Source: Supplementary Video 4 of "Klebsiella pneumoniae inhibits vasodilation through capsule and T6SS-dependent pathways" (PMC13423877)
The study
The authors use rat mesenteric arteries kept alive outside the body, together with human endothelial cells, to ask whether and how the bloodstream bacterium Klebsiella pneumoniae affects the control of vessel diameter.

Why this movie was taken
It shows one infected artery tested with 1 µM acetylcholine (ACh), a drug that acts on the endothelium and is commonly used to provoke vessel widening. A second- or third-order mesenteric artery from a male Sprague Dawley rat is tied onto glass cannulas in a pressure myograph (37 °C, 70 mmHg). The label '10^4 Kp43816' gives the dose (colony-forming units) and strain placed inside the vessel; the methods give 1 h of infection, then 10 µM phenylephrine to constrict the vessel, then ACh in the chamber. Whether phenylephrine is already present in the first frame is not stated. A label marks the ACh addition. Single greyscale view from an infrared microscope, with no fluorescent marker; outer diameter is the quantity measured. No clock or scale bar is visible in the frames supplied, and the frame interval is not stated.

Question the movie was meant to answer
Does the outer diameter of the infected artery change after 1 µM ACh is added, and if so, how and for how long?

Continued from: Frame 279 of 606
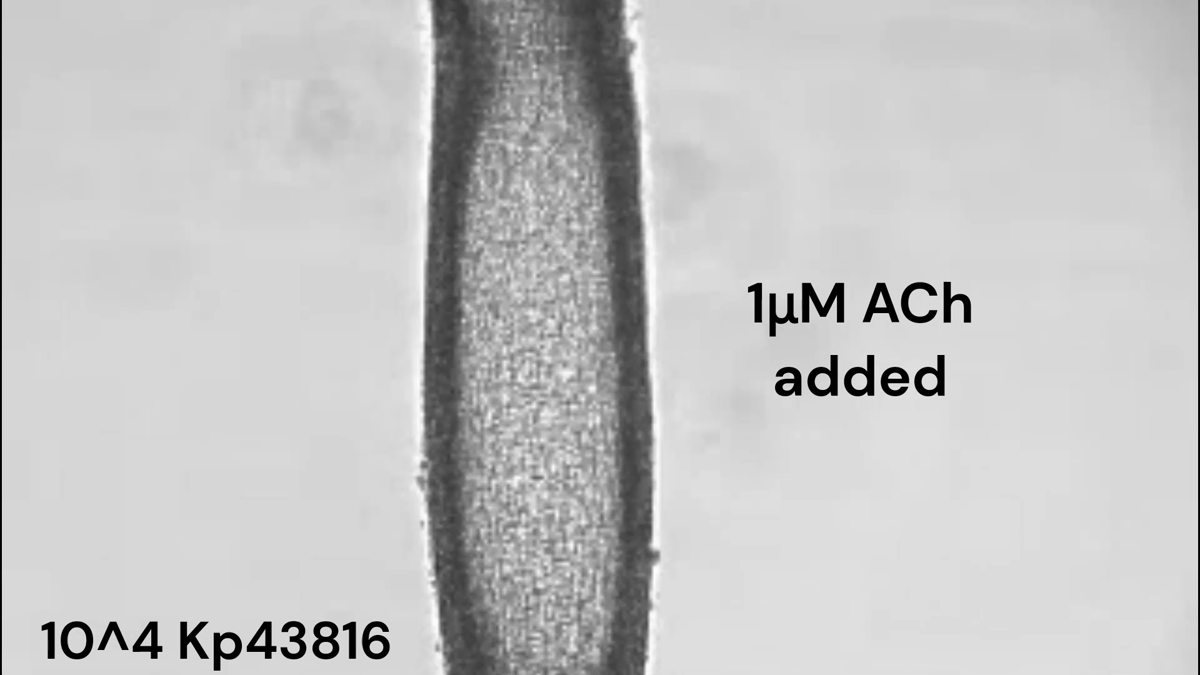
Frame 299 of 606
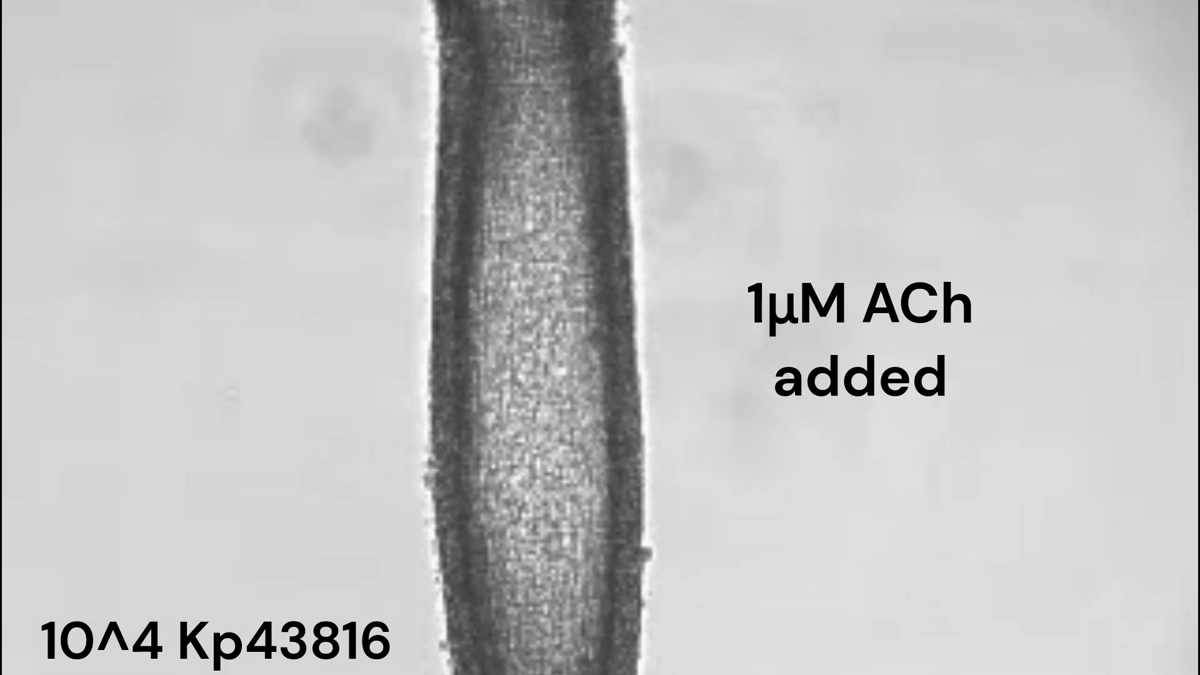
The artery is still constricting, and now in rhythm: its muscle tightens in steps, each followed by a partial relaxation, about every six or seven frames. The net loss is about 9% of outer diameter at mid-vessel, so nearly half of the ACh-induced widening is gone. Each rebound is roughly 1-2% of diameter, far above the stillness of the baseline, and the upper, middle and lower segments swing together. The lumen narrows by nearly a quarter as the side walls thicken and the centre transmits less light. Opposing adventitial tags again move inward without sliding lengthwise.

This is probably vasomotion superimposed on returning tone: muscle cells coupled by gap junctions oscillate in step as their calcium rises again. In phenylephrine-treated rat mesenteric arteries such cycles need endothelial nitric oxide (PMC7418934), so their appearance hints that the endothelium is not wholly silent. Neither calcium nor nitric oxide is measured here, and rhythmic pressure changes could mimic it.

The upper lumen tightens most, and the narrowed region extends farther down the vessel. Faint lengthwise streaks return there, probably the intima and elastic lamina refolding. The region that relaxed late may have a weaker endothelial signal or stronger muscle tone. The net narrowing under ACh fits fading dilator signalling against persistent phenylephrine; infection's contribution is still untested.

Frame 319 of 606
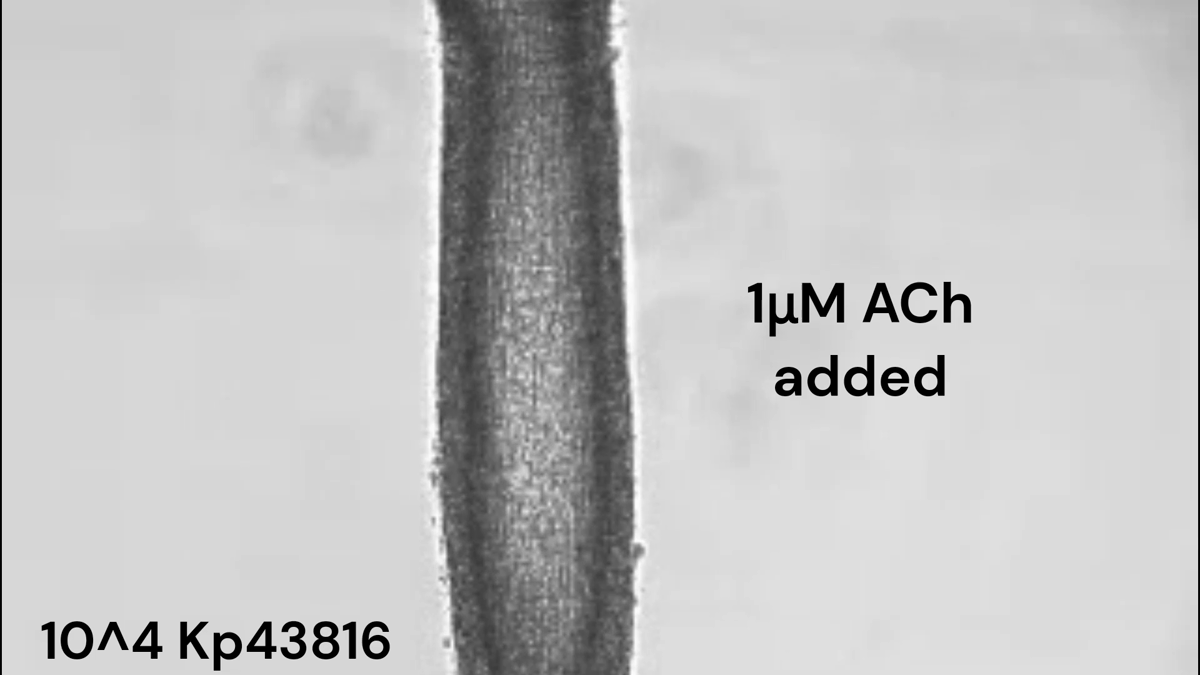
The artery keeps constricting: its muscle continues to shorten around the circumference, taking another 8% or so off the outer diameter at mid-vessel. The lumen loses more than a quarter as the side walls thicken. About two-thirds of the ACh-induced widening is now gone.

The lead has shifted. The middle and lower parts now narrow by about 7-8%, against roughly 5% in the already tight upper segment, so the barrel shape is flattening. Lengthwise streaks now reach mid-vessel and below, probably the intima and elastic lamina refolding. Tone is therefore returning throughout, which makes a defect confined to the upper segment a poor explanation.

The rhythmic swings continue at the same spacing but shrink, with rebounds of about 1-2% at first and almost none at mid-vessel by the end. All segments still move together, so the muscle remains coupled. Vasomotion would damp like this if muscle calcium were settling from oscillating to steadily raised as tone approaches its full level. The overall trend still fits a fading endothelial signal against persisting phenylephrine; infection's role cannot be judged here.

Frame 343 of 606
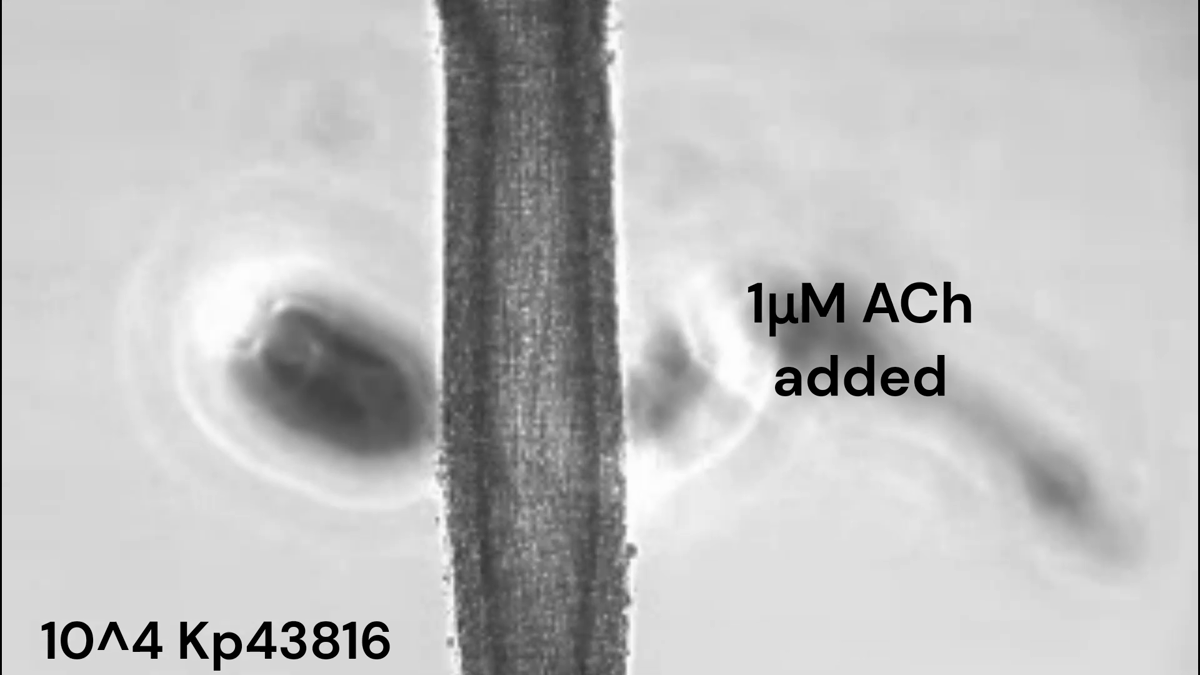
The artery is still constricting, but more slowly: outer diameter falls about 7% at mid-vessel, over slightly more frames than the previous 8% took. The muscle is probably nearing the point where regained tone again balances the 70 mmHg load. The lumen loses roughly 15% and the centre transmits less light, with lengthwise streaks along most of it. Nearly four-fifths of the ACh-induced widening is now gone.

The middle and lower segments narrow by about 7% and the upper, already tight, by about 5%, leaving the vessel nearly cylindrical. This fits dilator signalling fading along the whole segment while phenylephrine, if present, keeps driving contraction. The narrowing is now smooth: the rhythmic swings have died out, so vasomotion accompanied only the middle of the return of tone.

A large out-of-focus body drifts past, but constriction was already under way and does not jump with it. Because drifting material can cast such shadows, the earlier shadow is weaker evidence for when ACh was added than I suggested.

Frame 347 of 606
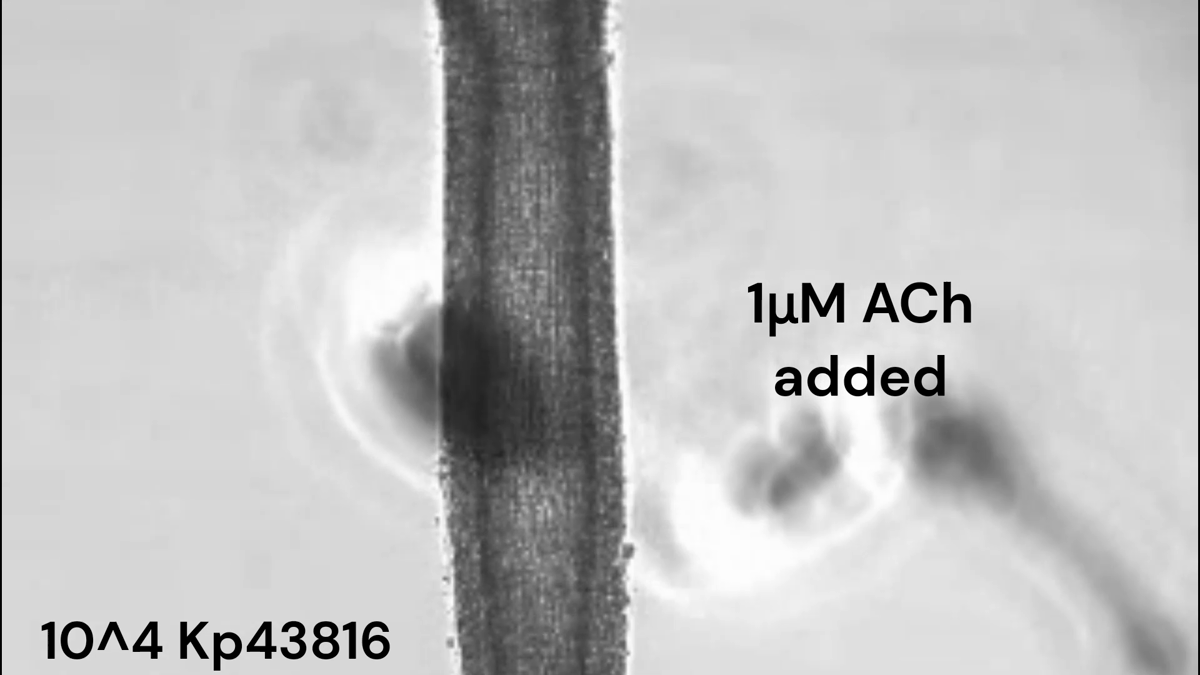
The artery holds nearly steady over this very short interval. Any narrowing is about 1%, near the limit of what can be resolved: the outer border and adventitial tag on one side may edge inward while the opposite border barely moves. That is about what the slow constriction seen before would add in so few frames. It therefore fits continued weak shortening of the muscle, but cannot show whether regained tone has now balanced the 70 mmHg load.

The dark patch over one side wall at mid-vessel is the drifting body overlapping the artery out of focus, not a local contraction or wall thickening. The wall keeps its outline as the body crosses, with no dent or focal spasm, so there is no sign that it presses on the vessel or provokes the muscle. The body's origin is unknown, and it is far too large to be a single bacterium. The fading of the dilation still has no cause that this movie alone can identify.

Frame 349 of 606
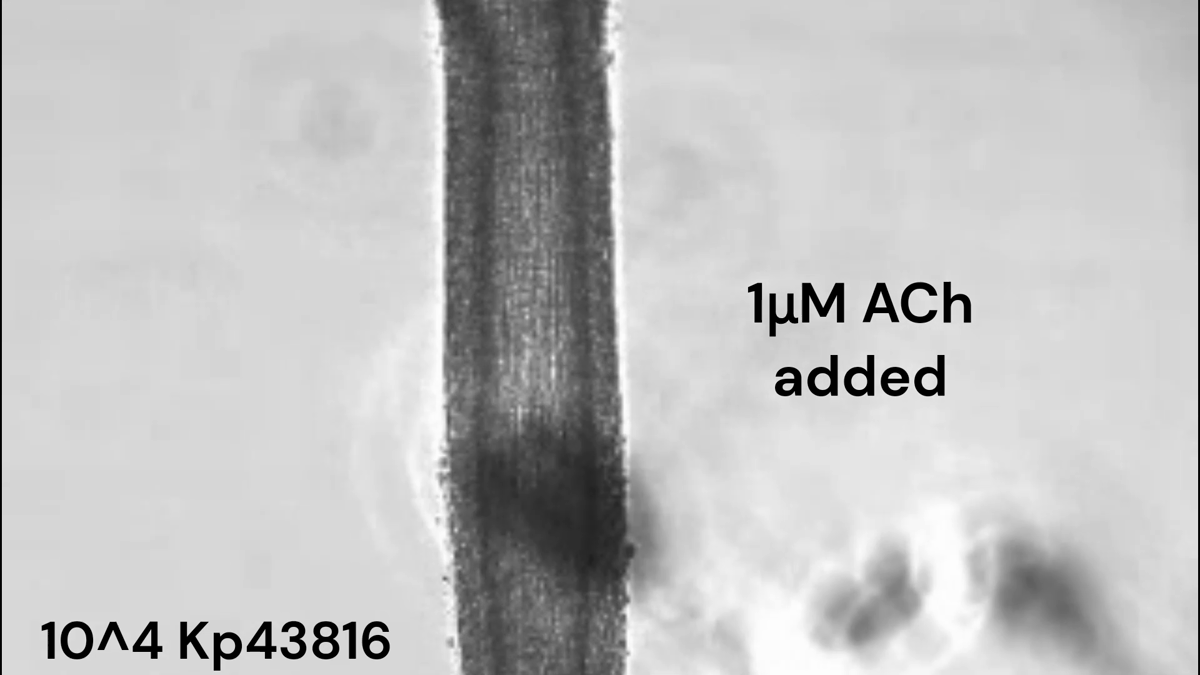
The artery did not visibly change calibre over these two frames: both outer borders, the probable inner wall borders and the adventitial tag stay in place within measurement noise. Muscle tension and the 70 mmHg load are therefore close to balance on this very short scale, but the interval is too brief to show whether the slow constriction has ended.

The mid-vessel wall, now uncovered as the drifting body moves on, has smooth edges, normal thickness and lengthwise streaks like those above it. This supports the earlier reading that the body caused no dent or focal spasm. The body crosses the full width of the vessel and shows beyond first one wall and then the other, so it lies outside the artery, in the bath, and is not a clot or bacterial clump in the lumen. The muscle's regained tone, and its unresolved cause, stand as before.

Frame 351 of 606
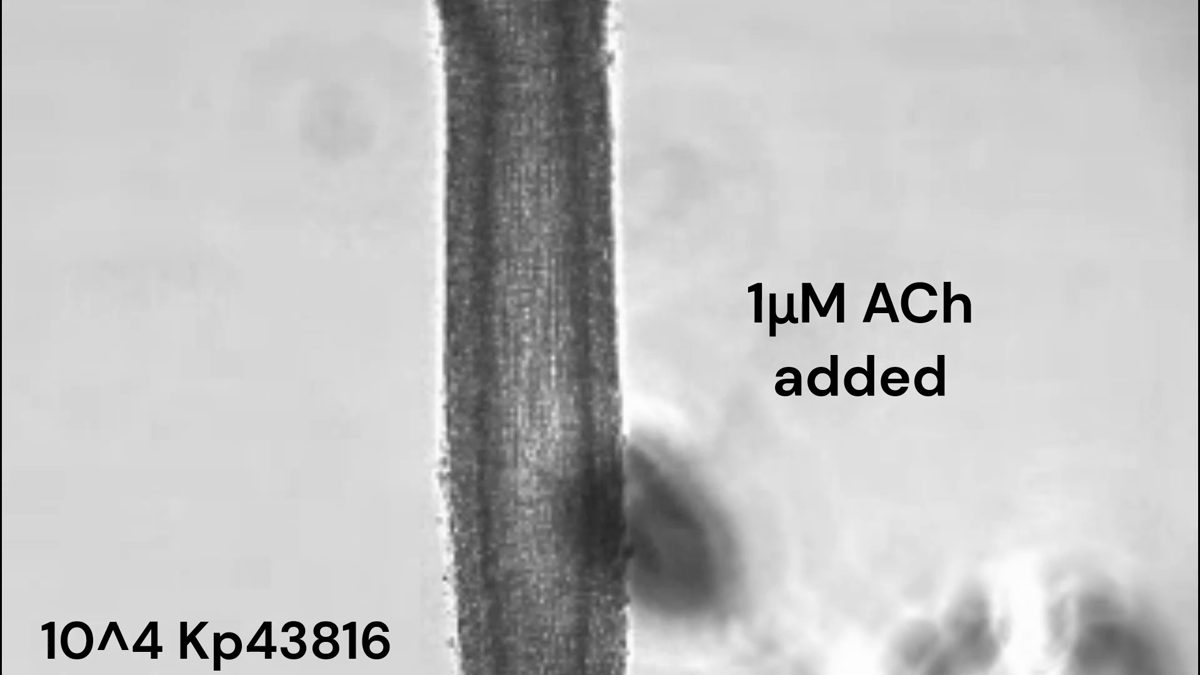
The artery again holds its calibre over these two frames: both outer borders, the probable inner wall borders and the small adventitial tag beside the drifting body stay in place within measurement noise. Smooth muscle tension and the 70 mmHg load therefore remain close to balance on this short scale, but slow constriction like that seen earlier would add too little here to detect, so a true plateau cannot be claimed.

The central lumen at mid-vessel is now largely uncovered, and its lengthwise streaks run on from the segment above. The intima and elastic lamina, if they are the source of the streaks, are therefore probably folded there too, which fits muscle tone having returned along the segment. Most of the body now lies beyond the wall, which does not bulge or dent as it passes, further supporting a position in the bath. The cause of the faded dilation remains open.

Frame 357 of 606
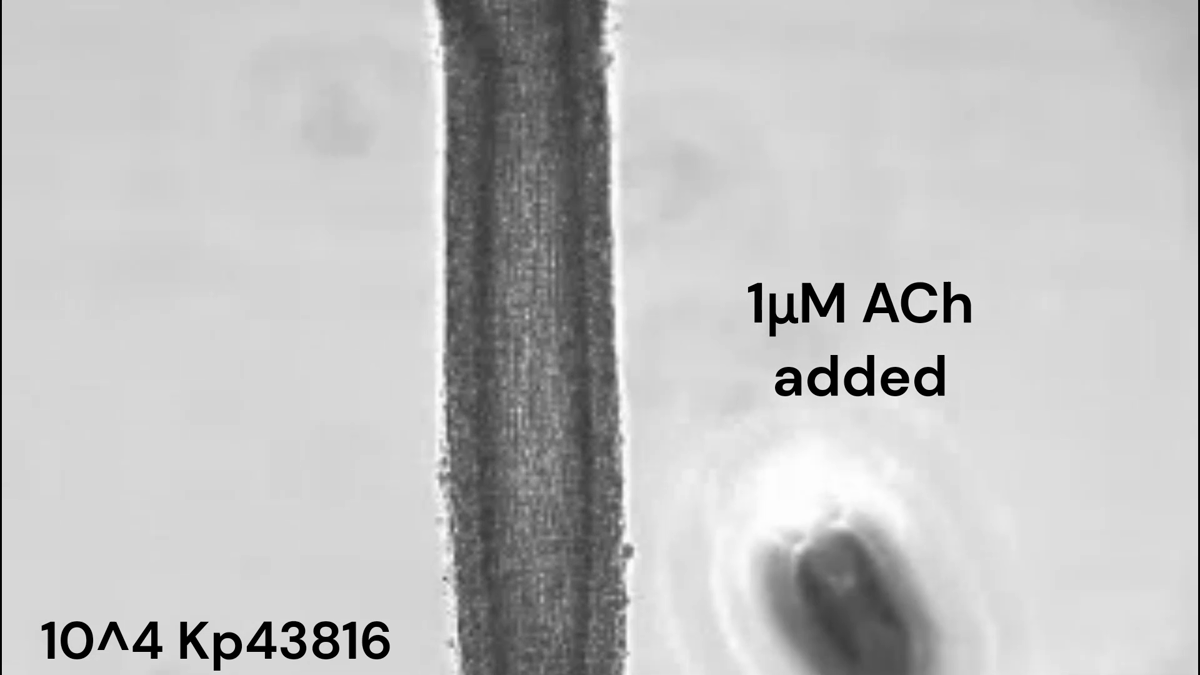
The artery is still tightening, very slowly: over these six frames the outer diameter falls by less than 1%, hard to tell from noise by itself. Taken with the preceding short intervals, total narrowing since frame 343 is about 3%, against the 4% or so that the earlier rate would have produced. Constriction is therefore slowing but has not stopped, and regained muscle tone is only approaching balance with the 70 mmHg load. Roughly 15% of the ACh-induced widening has not been lost.

The drifting body has now moved clear of the wall. The muscle neither relaxes nor tightens abruptly as it leaves, and the uncovered wall is smooth with lengthwise streaks still present, so the body did not visibly disturb vessel tone. Whether weak endothelial dilator signalling persists, and whether infection shortened it, cannot be told from this calibre.

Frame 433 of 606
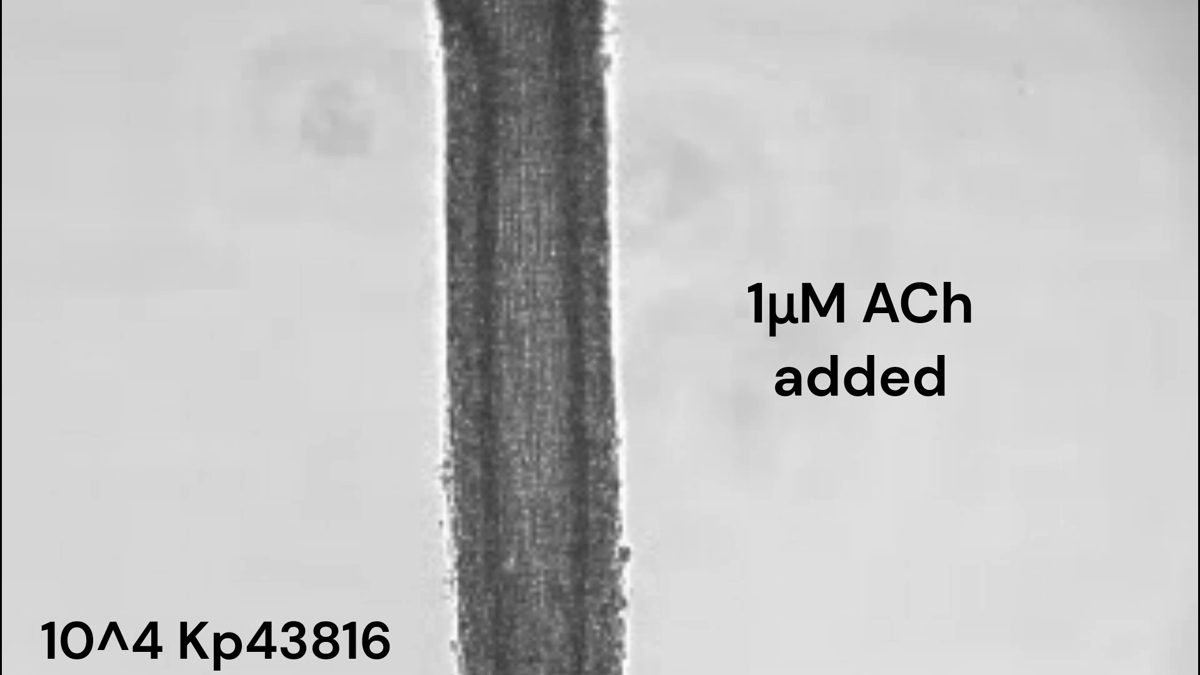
The artery settles into a new steady calibre: regained muscle tone again balances the 70 mmHg load. Outer diameter falls about 3%, mostly in the first part of the interval and then ever more slowly, before holding from around frame 415. The slow constriction therefore tails off rather than stopping abruptly. The vessel centre transmits slightly less light and keeps its lengthwise streaks, consistent with a contracted wall and a folded inner lining.

The muscle shows no second relaxation, and the rhythmic swings that accompanied the return of tone do not come back. With no washout labelled, the ACh dilation was transient. About a tenth of the widening remains, possibly weak residual endothelial signalling or partly lost phenylephrine tone, although the segment has also slid lengthwise since the start, so a slightly different stretch is being compared. Whether infection shortened the response still needs an uninfected artery.

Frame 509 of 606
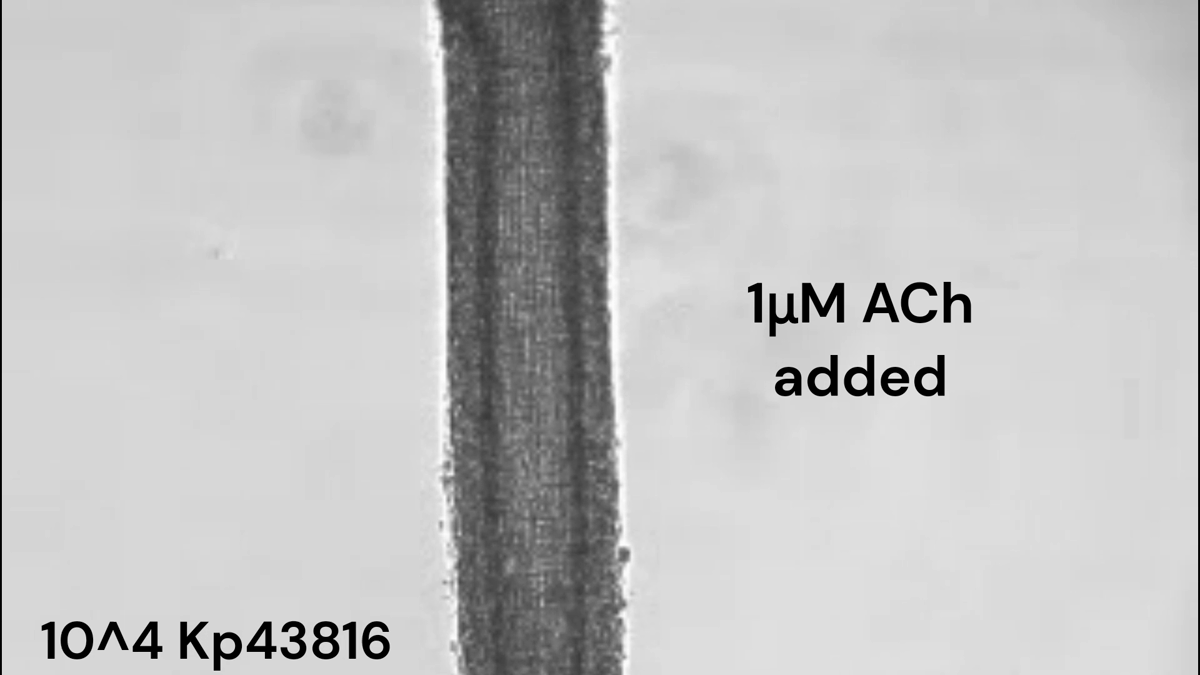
The artery did not visibly change: its outer borders, probable inner wall borders and adventitial tags hold within about 1% through these 76 frames, and the lengthwise streaks persist. Regained muscle tone and the 70 mmHg load therefore remain in balance.

A dilator signal that was still fading should have let the vessel narrow further, so endothelial signalling has probably either ended or settled at a low, constant level. The muscle holds its contraction without drifting, which in other arteries relies on maintained calcium entry and Rho-kinase-dependent calcium sensitisation under continued agonist; neither is measured here. With no second relaxation, any ACh still in the bath is not restoring the dilation. Steady tone cannot separate ACh breakdown from receptor desensitisation or an infected endothelium unable to sustain its output. A fresh ACh dose, a direct nitric oxide donor and an uninfected artery would help to distinguish them.

